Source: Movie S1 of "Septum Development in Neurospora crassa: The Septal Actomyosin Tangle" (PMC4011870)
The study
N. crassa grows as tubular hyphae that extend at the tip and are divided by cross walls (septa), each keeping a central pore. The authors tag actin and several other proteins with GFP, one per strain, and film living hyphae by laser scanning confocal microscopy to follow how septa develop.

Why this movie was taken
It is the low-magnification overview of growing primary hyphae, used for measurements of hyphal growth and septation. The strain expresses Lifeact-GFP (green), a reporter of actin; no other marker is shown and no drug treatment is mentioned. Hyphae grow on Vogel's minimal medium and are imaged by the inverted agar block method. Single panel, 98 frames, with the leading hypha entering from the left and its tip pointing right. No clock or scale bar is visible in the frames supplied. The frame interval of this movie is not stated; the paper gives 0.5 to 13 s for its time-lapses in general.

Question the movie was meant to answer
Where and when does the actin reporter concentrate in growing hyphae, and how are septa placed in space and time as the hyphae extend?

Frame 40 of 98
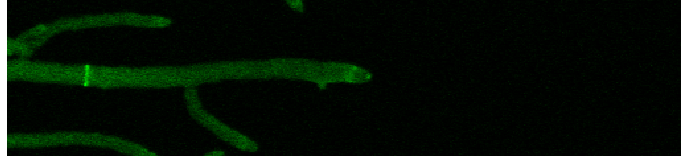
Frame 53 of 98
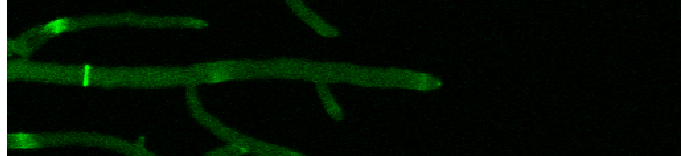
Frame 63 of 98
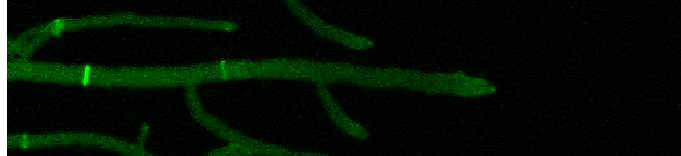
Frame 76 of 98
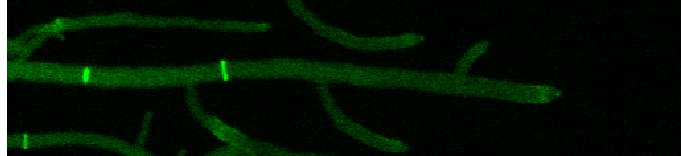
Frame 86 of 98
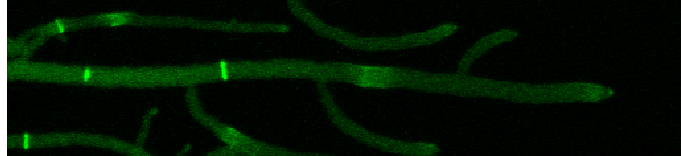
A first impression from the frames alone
New septal zones in different tubes start in two clusters, with a quiet gap between. Zones appear in the upper branch (45-48), lower hypha (about 48-50) and trunk site 2 (50-53). No clear new zone starts during about 54-72. Then zones appear in the lower branch (about 73), the upper branch's second site (about 75-81) and trunk site 3 (78-81). The clusters are about one trunk septal interval apart. Neurospora nuclei are generally considered asynchronous, so near-synchrony would be unexpected. Inference: connected cytoplasm may share a septation-competence signal or actin supply. The upper neighbour's zone (about 92) falls outside, and chance is possible with few events.

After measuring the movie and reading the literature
Apparent clustering of septum starts may be chance
New cross walls in neighbouring fungal tubes seem to start in two bursts, but one start is mixed up with a crossing tube, another brightening falls in the supposed quiet period, and these few events cannot be told from chance timing.

Neurospora hyphae lay down cross walls one after another, each heralded by a broad actin zone, the septal actomyosin tangle (SAT). The first reader saw zones of different tubes in Movie S1 begin in two bursts with a silence between, and suggested a shared signal.

First, what could not be tested: many connected and unconnected tubes, with nuclei marked, are needed, and no other movie offers them. With 4-6 side events the locking test finds true locking (SD 3 frames) only 43-76% of the time, and looser locking (SD 6) 9-13%. A null result here is weak.

The zones are real. Brightness over flank rises about two- to three-fold, with onsets at 28, 51 and 76 on the trunk, 43-48 and 76 in the upper branch, 48 in the lower hypha, 71 in the lower branch and 90 in the upper neighbour. Six of these 8 onsets fall in the two bursts.

The pattern is less secure. The zone that opens the first burst lies where a second tube's bright tip arrives at frames 38-46, and it grows from that contact. At the same spot a second zone-sized brightening starts at frame 64, in the supposed silence, and sharpens to a ring. A longest gap of 20 frames or more arises by chance about half the time; the post-hoc two-triples test gives p=0.053, or 0.12 with the frame-64 event. Locking to the trunk gives p about 0.08 on the reader's four side events, 0.10-0.30 with the neighbour, and 0.17-0.51 with the frame-64 event too; without the confounded zone it is 0.21-0.51. None of 5 event sets reaches 0.05.

One image speaks for coordination. In Fig. 1A, a wider field with this hypha in it, 5 of 5 leading trunks, not joined in view, carry an actin zone. If the frame was picked, independent tubes would allow this with probability 0.08-0.19; for a random frame 0.006-0.016. Taken at face value it fits hyphae on a level front reaching the critical length together, and needs no signal between connected tubes. Movie S5 shows myosin filaments entering a branch, but transfer between tubes was not measured; S6's overlap is expected from its frequent trunk zones.

What is solid is already in the paper: regular septation along one leading hypha, 3 of 3 zones here. Timing between tubes is not scored there, nor in any paper searched. Chance overlap is the preferred reading (about 62%, inference); the branch length rule behind it is untested, and the upper branch's two zones do not fit a fixed distance cleanly. The shared signal is not supported, nor excluded.

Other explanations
1. Front alignment or common history (about 25%): leading hyphae with level tips reach the critical length together. For: 5 of 5 leading hyphae in Fig. 1A, not joined within view, are at SAT or SAT-to-ring stage (scored by eye; the second is faint, the third already has a ring). Against: with independent phases this has probability 0.19 (11-frame zone) or 0.08 (9-frame zone) if a best frame was chosen, 0.016 or 0.006 for a random frame. How the frame was chosen is unknown. It does not explain side branches by itself.
2. Shared cytoplasmic signal or actin supply (about 10%). For: S5's legend says MYO-2 filaments move to the next trunk site 'and also to the branch', seen; Fig. 4 shows relay along a trunk. Against: trunks not joined in view overlap too; no transfer between tubes was measured. Connections beyond the field are unknown.
3. Imaging or environmental trigger (about 3%). Against: no frame or intensity jump.
4. Contact at U1 triggers that one zone (1 event only). For: it begins where the second tip touches. Against: it matures to a ring; contact and overlap in depth cannot be separated.

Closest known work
PMC4011870 (source, opened) is nearest: same strain and movie, regular septation along single leading hyphae and actin/myosin relay; it does not score timing between tubes. PMC4492595 (opened by keyword): nuclei within an Aspergillus nidulans cell divide (para)synchronously; other genus, nuclei not septa. PMC8360590 (opened by keyword): nuclei of syncytial fungi can divide autonomously; no septa. PMC3804505 (opened by keyword): Neurospora septation network, no relevant passage returned. PMC5133687 (opened by keyword): review mentioning the SAT. PMC11189396 (abstract only): hyphal circadian clocks, not septation. Left as new: only the unproved idea of timing between tubes; no searched open paper measured it in Neurospora.

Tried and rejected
Locking by mean distance, count within 7 frames, Rayleigh and gap tests: none below 0.05. Fig. 1A 5 of 5 as proof of synchrony: frame choice unknown. S6 as a repeat: not discriminating. Length rule in the upper branch: n=2, not a clean fit. The first power figure (0.59, uncalibrated threshold) is replaced by a check. Tip tracks of the lower hypha after it left view and of the upper branch in a check were wrong and not used. B1's ratio lies partly over a crossing tube.

